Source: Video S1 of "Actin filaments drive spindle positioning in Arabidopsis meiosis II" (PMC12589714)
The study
The authors ask what sets the position of the spindles in the second division of male meiosis in Arabidopsis thaliana. In these cells no wall forms between the two spindles until the end of telophase II; a band of organelles lies between them. They compare wild type with the jas mutant, in which this band is disrupted, and also study actin.

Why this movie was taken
It is the wild-type (Col-0) overview, showing many cells within an anther; a companion video zooms into one cell. Flower buds of about 0.5 mm, with outer sepals removed, were embedded in agarose and imaged live by light-sheet microscopy at 21°C. Green is TUB-GFP, which labels tubulin (microtubules). Single panel; the methods describe selecting a single z-plane from stacks covering the whole anther. The printed clock runs from 0 to 319 min; the methods state a stack every 45 s, and this difference is not explained. Scale bar 5 µm.

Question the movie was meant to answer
How does the tubulin signal in the meiotic cells change over time, and where do the spindles lie relative to each other?

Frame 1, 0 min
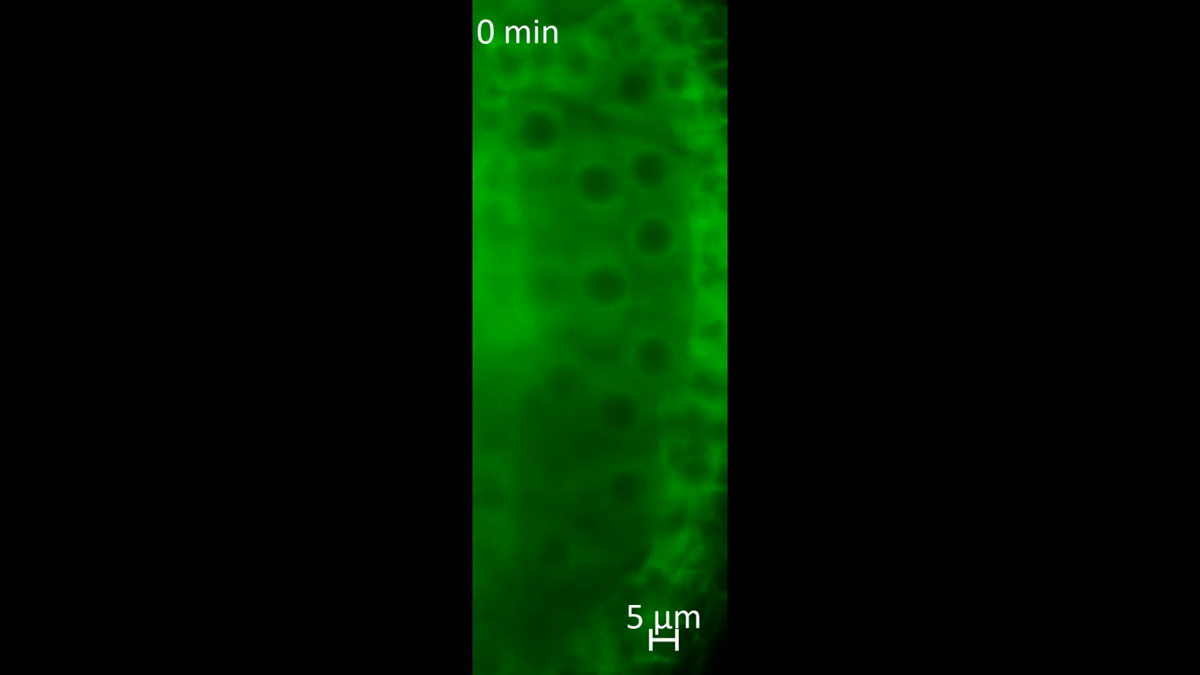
The system is an Arabidopsis anther lobe: a column of male meiocytes enclosed by the tapetum and outer wall layers. Each meiocyte divides its nucleus twice to produce four haploid nuclei. In Arabidopsis, cytokinesis waits until both divisions are over, so the two second-division spindles share one cytoplasm, with a band of organelles between them rather than a wall. The study asks whether this band sets where those spindles lie, and this wild-type movie supplies the normal sequence. TUB-GFP marks both free tubulin and polymer, so a diffuse signal reports mostly soluble subunits or unresolved microtubules, while a concentrated one reports assembled arrays.

At 0 min the meiocytes have not begun dividing. About ten round nuclei, roughly 6 µm across, exclude tubulin and appear as dark discs, which implies that their envelopes are intact. The cytoplasm around them is nearly uniform, with a slightly brighter rim at several nuclei, probably microtubules starting to gather on the nuclear surface. No spindle is visible in any cell. This fits prophase I, probably late, although chromosomes are unlabelled and the stage cannot be confirmed. The fainter nuclei probably lie partly outside the plane. The smaller, brighter cells along the flank are somatic, tapetum or wall.

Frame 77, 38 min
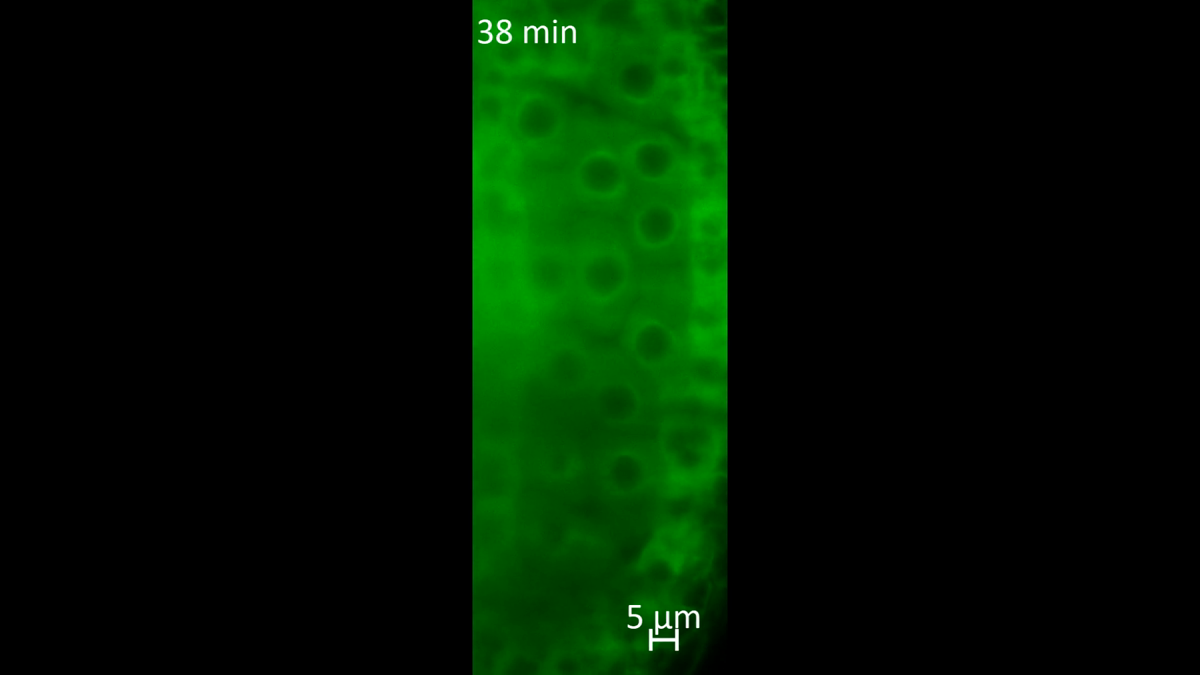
The meiocytes are gathering microtubules around their nuclei, the step that prepares for the first spindle. The faint rim of TUB-GFP seen at the start becomes a clearer ring, building slowly at first and most distinct by 38 min. It encircles several nuclei, though unevenly on some. A small focus shift could sharpen it late on, but the rim was already strengthening before then.

Plant cells lack centrosomes. In other plant cells, γ-tubulin complexes on the nuclear envelope nucleate microtubules, and that probably happens here, perhaps with existing polymers being drawn inward. Earlier live imaging of Arabidopsis meiocytes showed a perinuclear ring just before envelope breakdown, so late prophase I now looks more likely.

The nuclei still exclude tubulin and stay round, so their envelopes are probably intact, and no spindle has formed. Several meiocytes change together, consistent with the synchrony expected of cells sharing a lobe and, earlier in prophase, cytoplasmic channels.

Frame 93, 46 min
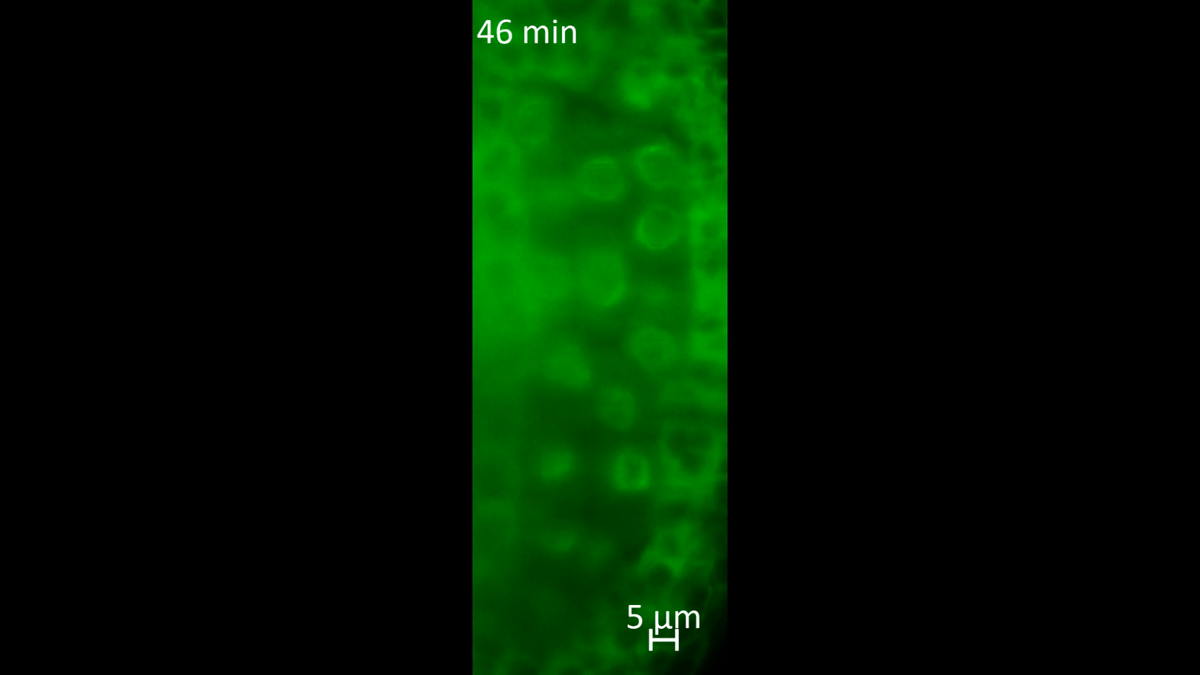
The meiocytes have broken down their nuclear envelopes and begun building the first-division spindle, which ends prophase I. At 42 min the clear nuclei still exclude tubulin. By 44 min TUB-GFP has entered the topmost nucleus and several lower ones, and by 46 min it has entered essentially all of them. Each nucleus fills within about two minutes, far faster than the ring built up. A focus shift is unlikely, since neighbours in the same plane change at different moments.

Diffusion alone would only even out the signal, but the former nuclear regions now outshine a darkening cytoplasm. Tubulin is therefore being concentrated there, probably by polymerization around the chromosomes as perinuclear microtubules move inward. Rim remnants persist in several cells, and one lower cell has a compact, angular array with a dark centre, possibly chromosomes. No clear bipolar spindle is visible yet.

The middle cells lag both ends, so timing is near-synchronous rather than a simple wave along the lobe.

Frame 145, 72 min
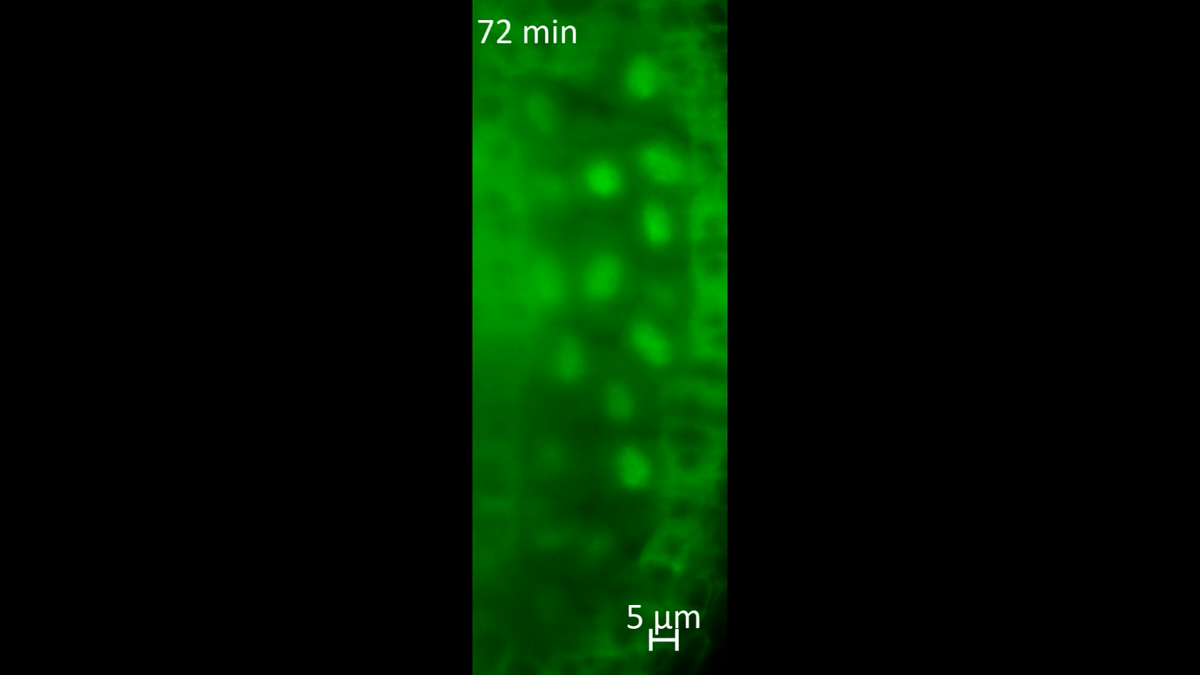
The meiocytes have assembled their first-division spindles and are holding them. Assembly is fast: the perinuclear rings present at 46 min are replaced by compact, filled TUB-GFP bodies by 50 min, including in the lower cell that had a dark centre. Without centrosomes, microtubules around the chromosomes are probably bundled and sorted by motors and crosslinkers into two poles.

The next 22 min bring slower refinement. Several bodies become clearer ovals, roughly 5 by 7 µm, while the surrounding cytoplasm stays dim, as expected if tubulin is held in polymer. The arrays brighten together between 68 and 72 min, which may reflect denser microtubules, but a focus shift could contribute.

Each cell in focus still has one undivided array, so anaphase I is not evident. Prometaphase to metaphase I is likely, probably while bivalents attach and align. Long axes differ between neighbours, so the lobe imposes no obvious common division axis; the rounder profiles may be spindles viewed nearly end-on.

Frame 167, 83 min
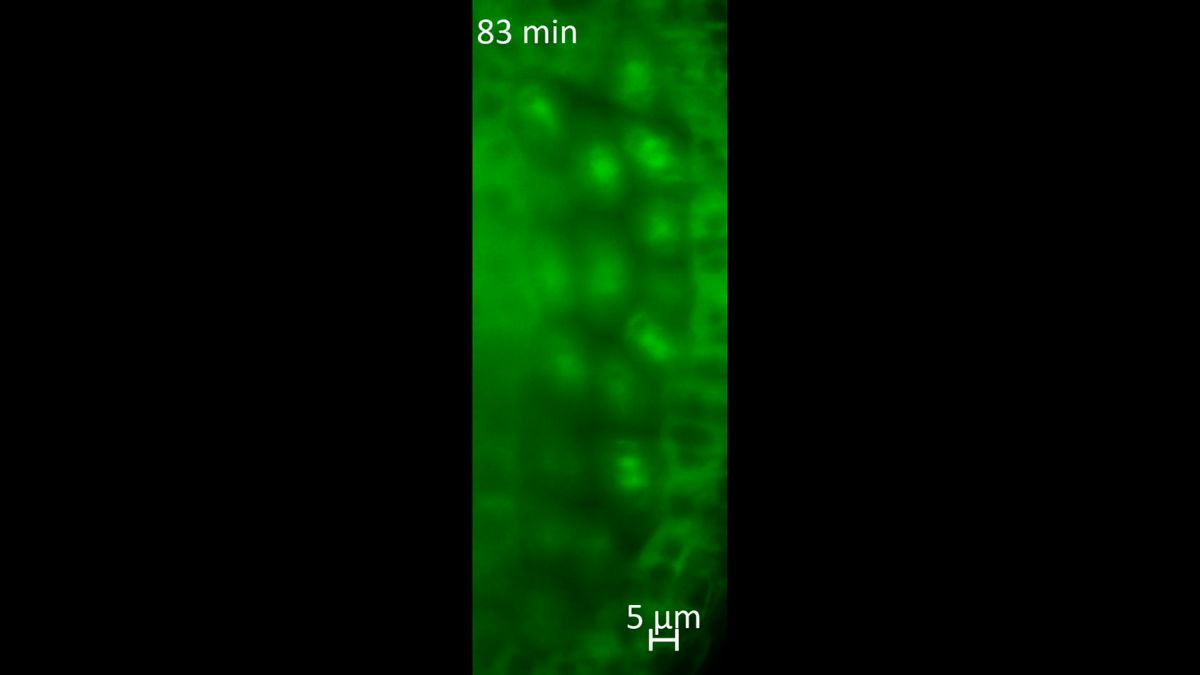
The meiocytes have entered anaphase I and several are probably reaching telophase I, when homologous chromosomes move apart. Up to 76 min the spindles tighten, several into narrower, brighter bars, as expected of a mature metaphase spindle. The change then comes within minutes. The lowest clear spindle is split by dark gaps at 78 min, and by 80 min the oblique spindles along the flank have a bright central body with faint TUB-GFP arcs beyond one or both ends.

The central body is probably the midzone, the microtubules left between the separating groups. The dimmer zones between it and the arcs probably hold chromosomes, with microtubules gathering on their far sides, but DNA is unlabelled. In one upper cell the arcs lie farther apart than the old spindle ends, suggesting elongation.

By 83 min several midzones are dimmer and broader, probably from reorganization into a phragmoplast-like interzonal array, although focus could contribute. Neighbours change within minutes of each other. No dividing wall is evident, though tubulin would not label one.

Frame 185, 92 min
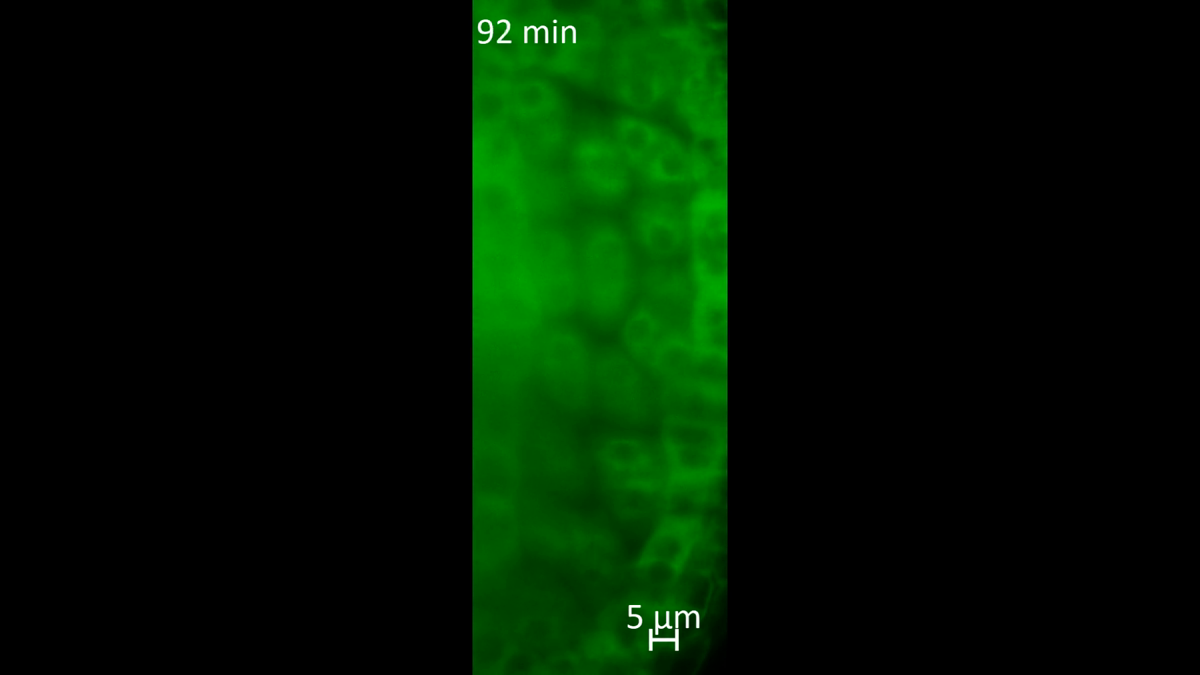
The meiocytes finish the first nuclear division and enter interkinesis, the short pause before meiosis II. The midzone arrays weaken sharply between 84 and 86 min, and round zones excluding TUB-GFP emerge at their ends. By 88 min the upper flank cell holds two ringed, dark daughter nuclei, about 3.5–4 µm across and 9 µm apart centre to centre by 92 min. Their sharp exclusion of tubulin suggests nuclear envelopes have re-formed around each chromosome set, supporting the earlier placement of chromosomes beside the midzone. The rims are probably microtubules renucleated on those envelopes.

The midzone does not vanish at once. In the upper flank cell, two brighter patches flank the axis between the nuclei until about 90 min, possibly an interzonal array cut in section. In the lower flank cell, which also shows a nucleus at each end about 10 µm apart, bright bars still lie between them at 90–92 min. The cytoplasm brightens as the arrays fade, consistent with depolymerization releasing tubulin. Several other cells show only one clear nucleus, the sister probably lying out of plane.

This array apparently dissolves without dividing the cell, as expected when cytokinesis is delayed, though neither walls nor the organelle band are labelled.

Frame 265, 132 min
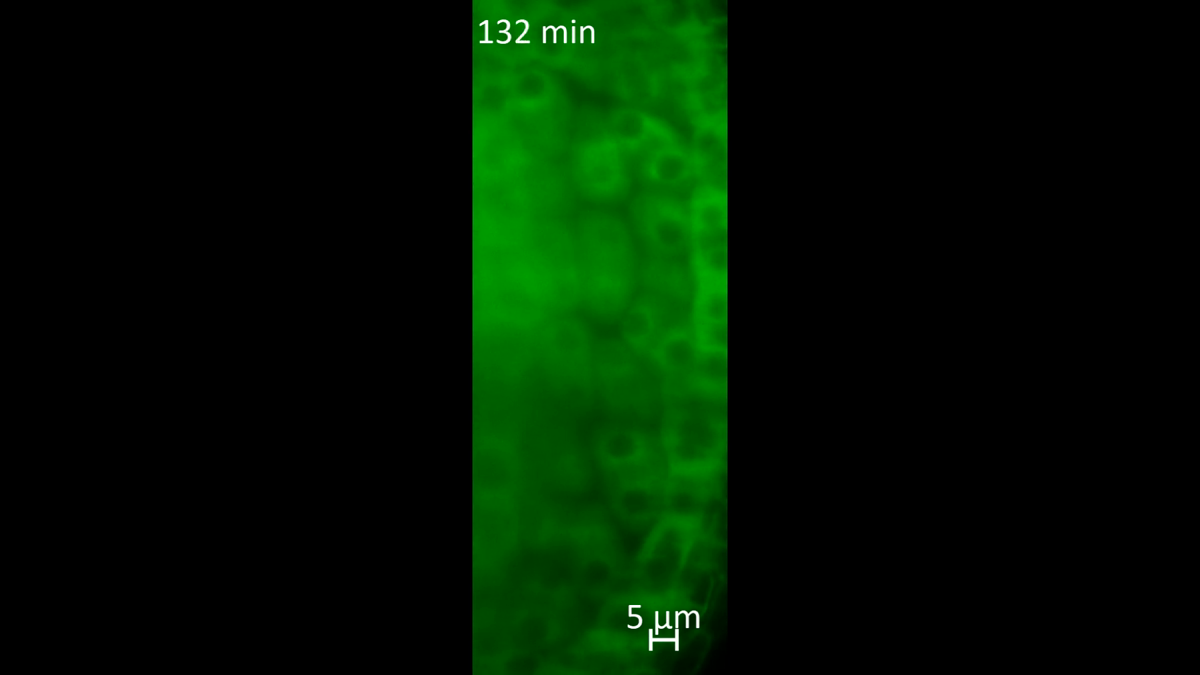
The meiocytes pass through interkinesis, and their daughter nuclei swell and move apart, then start to come back together, in what is probably one shared cytoplasm; no second-division spindle appears. Both nuclei in the upper flank cell still exclude TUB-GFP, become darker and better defined, and grow from about 3.5 to 4–5 µm across, mostly by 100–106 min, consistent with intact, expanding envelopes. Their TUB-GFP rims fade by about 105–110 min. Sister nuclei separate from about 9–10 to 12–13 µm by 112–124 min in both clear flank cells, reaching opposite cell edges. They then draw back slightly, to just under 12 µm by 132 min.

TUB-GFP fills the cytoplasm between sister nuclei, without a lasting midzone. In other work, microtubules rearrange radially around the two nuclei at this stage [PMC6559805], and the organelle band forms across the equator at the end of the first division [PMC5853252]. Either could push the nuclei apart and so prepare spindle spacing, but this movie cannot separate those causes.

From about 128–130 min the rims strengthen again, and by 132 min one upper nucleus has brighter flanking patches. Microtubules are probably regathering on the envelopes before meiosis II, as the nuclei move back inward.

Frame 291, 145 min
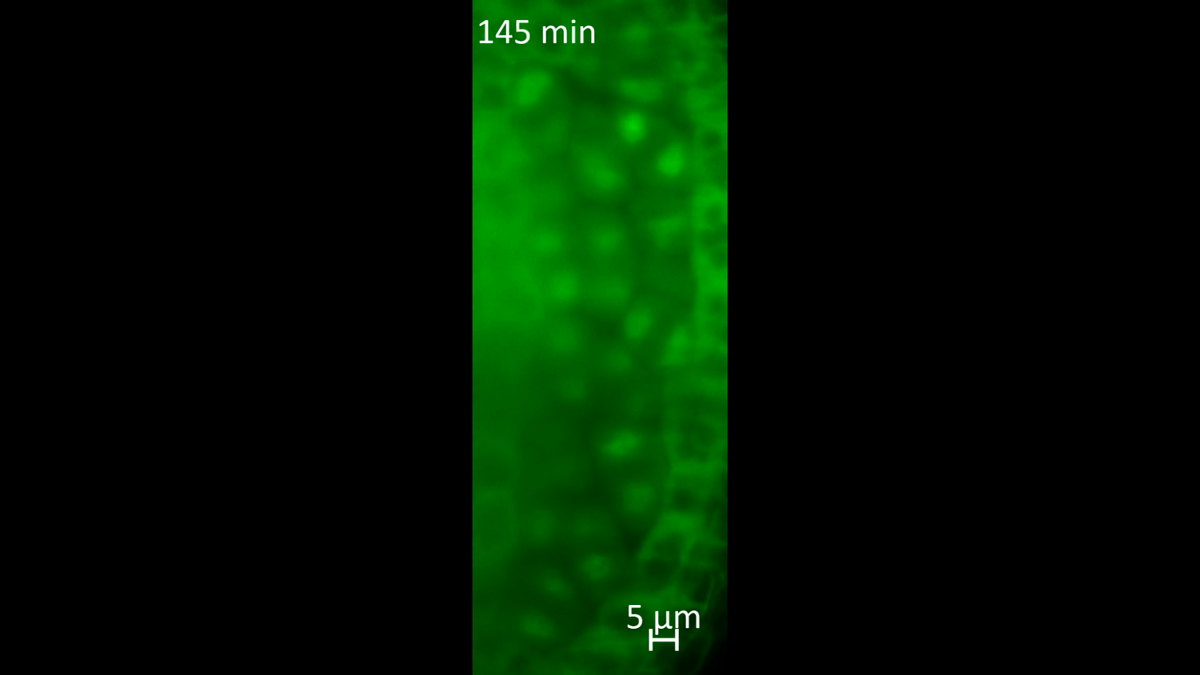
The meiocytes enter meiosis II: sister nuclei break down their envelopes and each starts its own spindle in what is probably still a shared cytoplasm. TUB-GFP strengthens into clear rings by 134–138 min, while a bright strand bordering the upper flank pair fades. This continues the regathering seen at 132 min, and the whole ring builds in about ten minutes, faster than the first. The sister nuclei also keep drawing inward, from just under 12 to about 10–10.5 µm apart by 137 min. Tubulin then enters the nuclei: the inner sister of the upper flank pair leads at 138 min and its partner follows at 139 min, while the lower flank sisters fill at 139–140 min and most others by 141 min. Sisters therefore switch within about a minute of each other, as expected if they share cell-cycle signals in one cytoplasm.

By 145 min compact arrays, roughly 4–6 µm, shine against dimmer cytoplasm, as expected if tubulin is being polymerized around chromosomes. Both clear flank pairs form about 10–10.5 µm apart, where their nuclei had come to rest, so spacing was largely set just before envelope breakdown. The unlabelled organelle band could have maintained it, but that is untested here. One lower spindle already elongates across the sister axis; most poles remain unclear.

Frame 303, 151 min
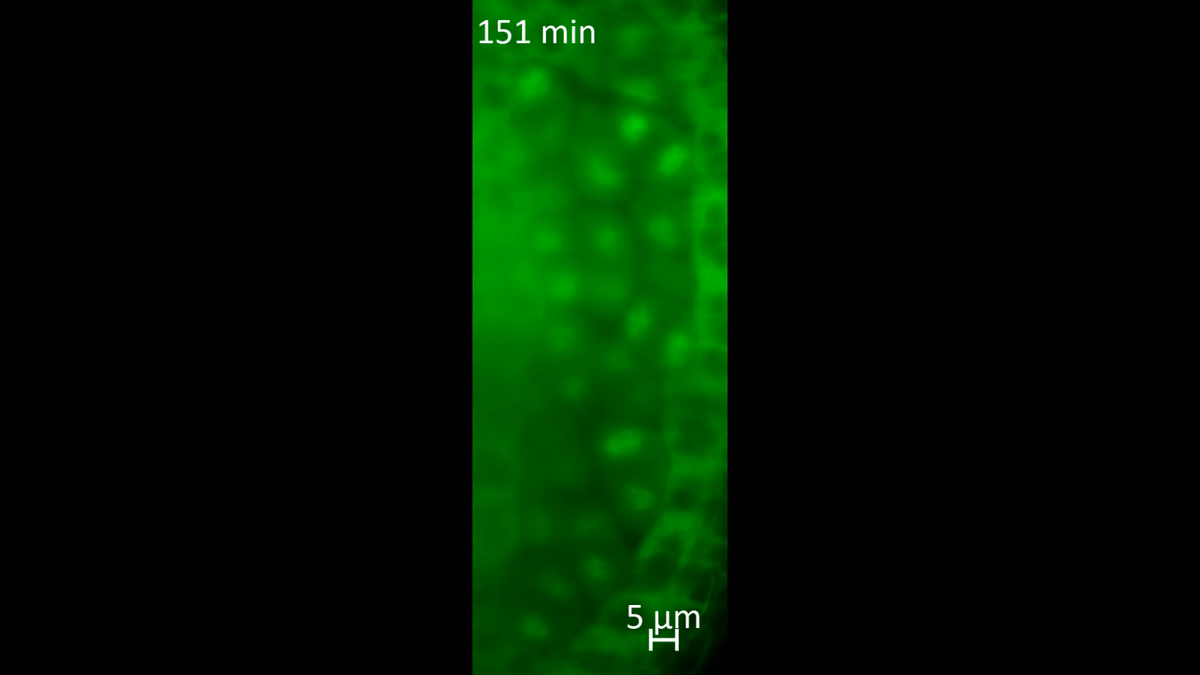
The meiocytes are shaping their second-division arrays into spindles, probably in prometaphase II. In the upper flank pair, the outer sister changes from a rounded body into an oblique oval, mostly by 147 min, then holds that form. Below it, a three-cornered TUB-GFP array by the tapetum narrows into a compact oval between about 147 and 151 min. That probably shows extra poles merging into two, as expected where motors and crosslinkers organize microtubules without centrosomes, although a spindle tilting through the plane could look similar.

The upper sisters stay about 10 µm apart while they are remodelled, so assembly neither draws them together nor pushes them apart. The outer spindle lies across the line joining the sisters; the inner one leans the same way around 147–149 min but then looks rounder, so its axis is less certain. In the lower pair, about 11 µm apart, the elongated spindle keeps its crosswise axis, while its sister remains irregular. No array splits, so anaphase II is not evident.

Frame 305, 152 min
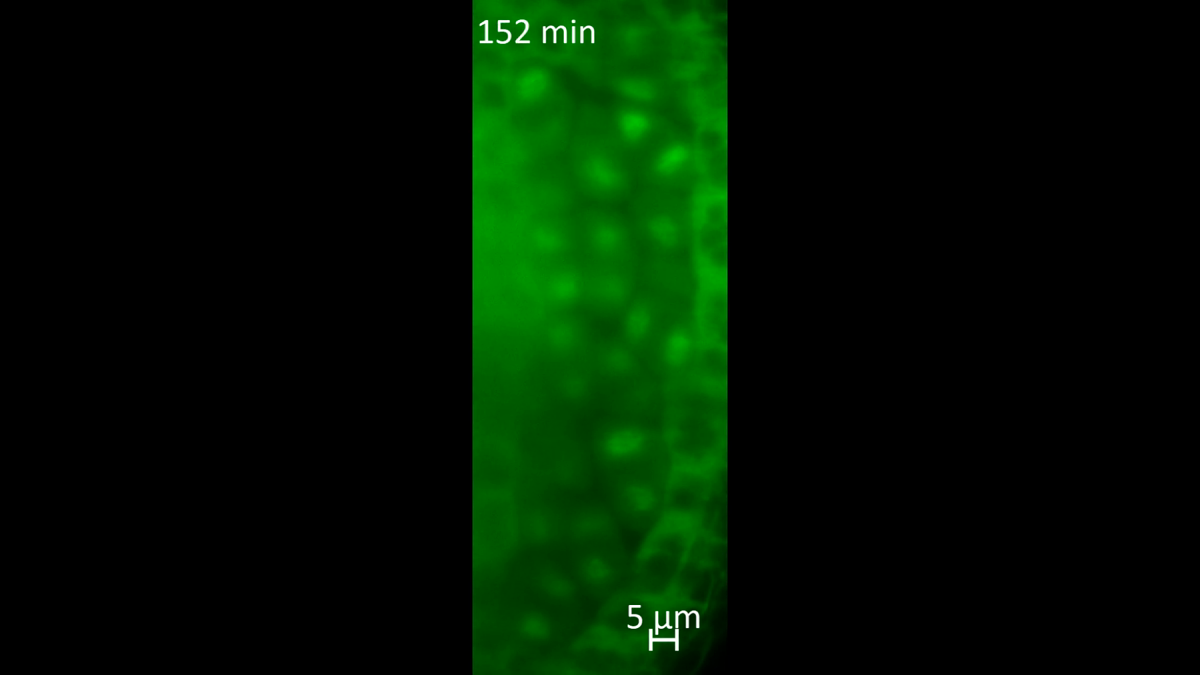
The meiocytes are still refining their second-division spindles, probably in prometaphase II, and one minute brings no clear biological step. In the upper flank pair, the outer sister's spindle looks slimmer and its long axis differs by roughly 10°, while its centre stays nearly in place. Non-dividing wall and tapetal cells change in detail and brightness at the same moment, so a shift of the optical plane through a tilted spindle is likelier than a real rotation. The inner sister looks more wedge-shaped, broad on one side and tapered on the other; it may not yet have two settled poles, or the plane may now cut it differently.

The sisters remain about 10 µm apart, and the outer spindle still lies roughly across the line joining them. Spacing therefore holds while the spindles are completed, as expected if position is constrained, although this movie does not show by what. The lower crosswise spindle holds its axis, and no array splits, so anaphase II is still not evident.

